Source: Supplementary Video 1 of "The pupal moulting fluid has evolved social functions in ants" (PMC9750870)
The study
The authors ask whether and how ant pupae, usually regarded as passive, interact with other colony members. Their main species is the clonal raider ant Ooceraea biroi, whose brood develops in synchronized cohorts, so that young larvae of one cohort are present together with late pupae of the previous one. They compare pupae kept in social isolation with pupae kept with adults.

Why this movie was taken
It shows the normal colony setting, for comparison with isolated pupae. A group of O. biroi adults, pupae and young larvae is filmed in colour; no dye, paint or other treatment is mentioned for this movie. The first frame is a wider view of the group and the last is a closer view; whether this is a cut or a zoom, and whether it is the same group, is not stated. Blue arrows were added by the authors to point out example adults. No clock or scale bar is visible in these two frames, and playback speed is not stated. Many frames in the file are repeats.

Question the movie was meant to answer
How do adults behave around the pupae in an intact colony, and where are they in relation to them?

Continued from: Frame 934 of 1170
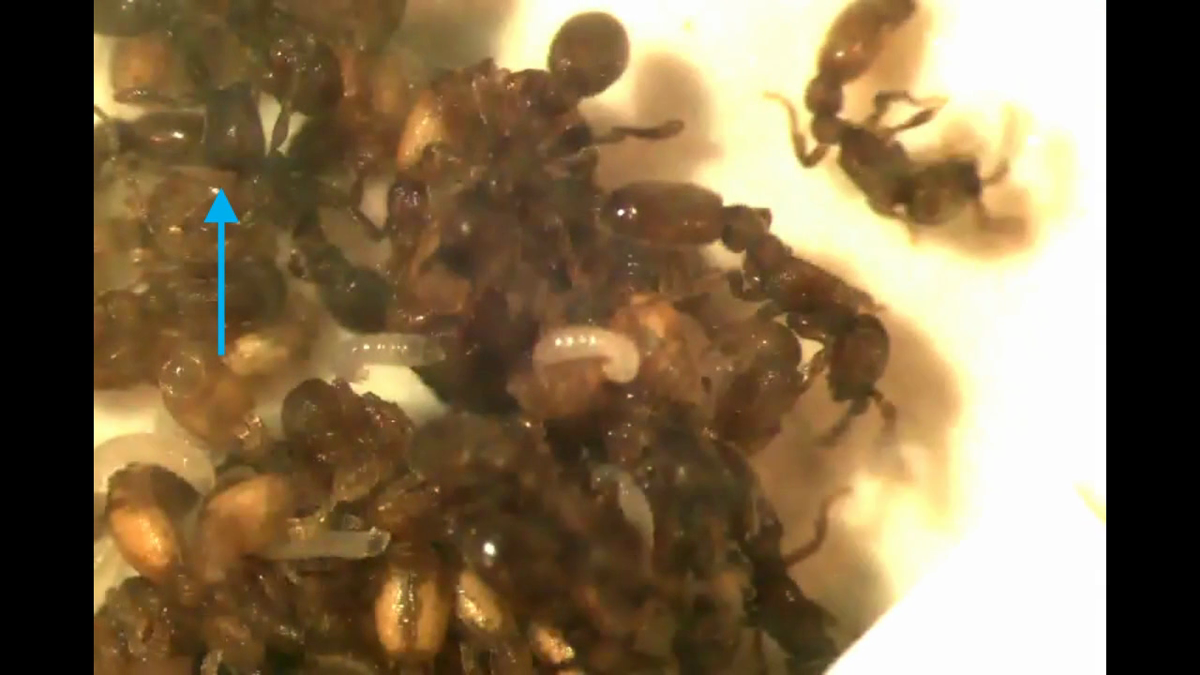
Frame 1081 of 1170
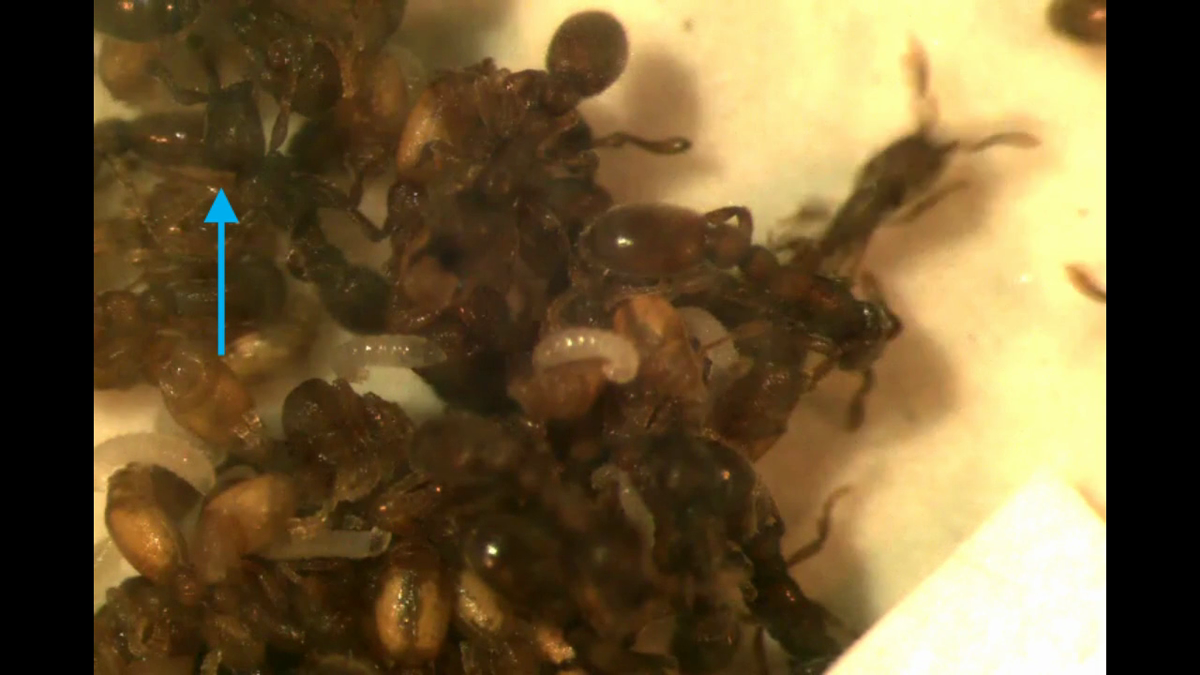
The colony is sending another worker out from its crowded brood, while most of the pupae and larvae stay where they are. As the floor worker, which had turned around and then paused with its legs folded, starts to leave, antennae emerge behind the worker straddling the edge. Their owner quickly extends its head and forebody over the floor with both antennae spread. The departing nestmate may have prompted this, but the timing alone cannot show that. Emergence here shows that the pile conceals mobile workers as well as settled nurses.

The straddling worker first repeats its antennal sweeps, then shifts its gaster and head as the other pushes past. Beside the brownish pupa, a pale larva comes clearly into view, bent against the pupa's side, well before the worker emerges. The jostling therefore did not uncover it; small shifts of the larva or its neighbours are more likely.

The central larva remains curled over its pupa. The indicated adult stays among the brood but keeps repositioning one antenna over its neighbours, so it is still sampling them. This prolonged contact would allow fluid uptake, but no drinking is resolved.

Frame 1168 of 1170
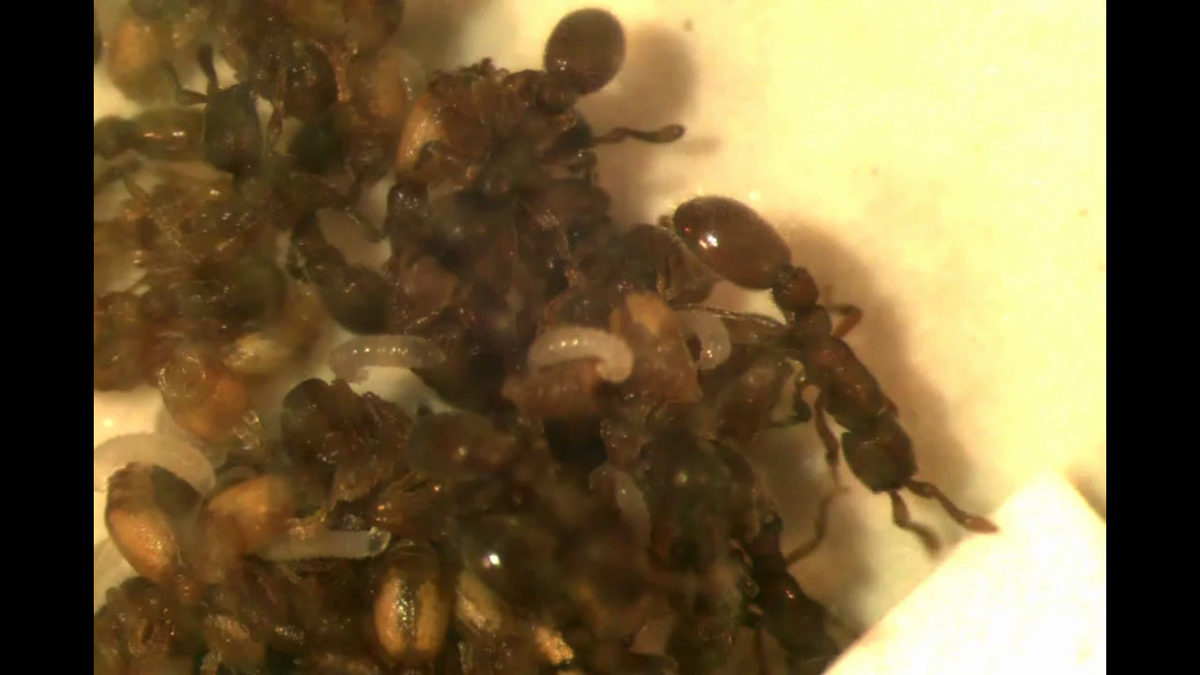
The colony ends the movie still exchanging workers between brood and open floor while its core holds. The worker that had emerged walks clear of the pile, slows, then leaves. A new nestmate's antenna meanwhile comes in from the far side of the floor. The straddling worker then lowers its head, reaches off the pile with its antennae spread, and brings one close to the newcomer's antenna; shortly afterwards the tips seem to touch. This order fits a response to the nestmate's odour and brief antennal recognition, though one case cannot show cause. It settles facing that side, its gaster and a hind leg still close to the brood, and the newcomer withdraws.

The straddling worker's shift bares more of the brown bodies beneath it, at least one apparently a late pupa. Late on, another adult moves across in front of the indicated one, briefly covering a tan pupa, then moves off and exposes it again, while the indicated adult stays.

The central larva remains curled over its pupa. Such lasting contact, with changing adult cover, is what feeding on pupal secretions would require, but no fluid or drinking is visible.

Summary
The colony keeps most of its brood still while adults move around and over it. In the wide view (frames 4–802), tanned late pupae and pale larvae lie in touching piles under many adults, and both indicated adults stay on their piles. Mobile workers supply the turnover. One leaves an upper-left pupa, passes the indicated adult (frames 5–67), reaches the central cluster (214) and the upper-right pile (361), then pushes in between them (441–501); probably the same ant stands outside at 505. A larva covered in the central cluster by 214 is back in view, in place, by 361. By frame 655 an adult has climbed from one lower-left pile to the next, and through 802 rim workers alternate probable grooming with antennal sampling.

The view cuts at frame 805. In the closer view, a worker emerges from the brood by frame 1081 and leaves by frame 1168, while the straddling worker reaches toward a newcomer's antennae (1097–1127). A central larva stays curled over its pupa throughout. Pupae thus remain in contact with a changing set of adults, which would permit grooming or uptake of secretions. Playback speed is unknown, so real durations are too.

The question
The movie answers this partly. It answers position clearly: most adults sit on, around or between the pupae, with few on open floor (frames 4, 214 and 655), and the closer view shows adults among the brood (805 and 1168). Contact is sustained by settled adults and redistributed by workers that join, leave, cross between piles or change their hold, as on the isolated upper-right pupa (4, 214, 508). Not all floor adults are mobile: two beside the lower-right pile keep their places throughout the wide view.

It does not show what adults do at the pupal surface. Licking, drinking and feeding are unresolved, and no fluid is visible. Without an isolated group here, the movie cannot show that pupae need this contact or supply anything in return.

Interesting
1. Larvae stay against pupae. One remains curled over a pupa from frame 805 to 1168. Larvae could be feeding on pupal secretions, or simply parked there by workers. I am sure of the contact, not of feeding. Dye injected into pupae and later found in larval guts, with and without adults, would test this.

2. Adult cover shifts between pupae. One adult crosses from pile to pile (frames 521–655) and one worker visits several piles in turn (5–361). Care may be shared across the brood, rather than each pupa having one nurse. I am fairly sure of the movement, but not that each visit includes care. Individually marked adults and pupae, tracked for days, would show how contacts are distributed and whether they follow pupal age.

3. The left-edge worker draws in one antenna at a time in three bouts (about frames 411–461, 549–601 and 711–759), then walks along the pile (781–802). Cleaning might restore odour sensitivity, but in the first bout the other antenna was already near or on a pupa, so cleaning does not simply precede brood contact. This is one ant, so confidence is low. Comparing grooming before and after brood contact and at random times, then blocking antennal cleaning and measuring brood detection, would test it.

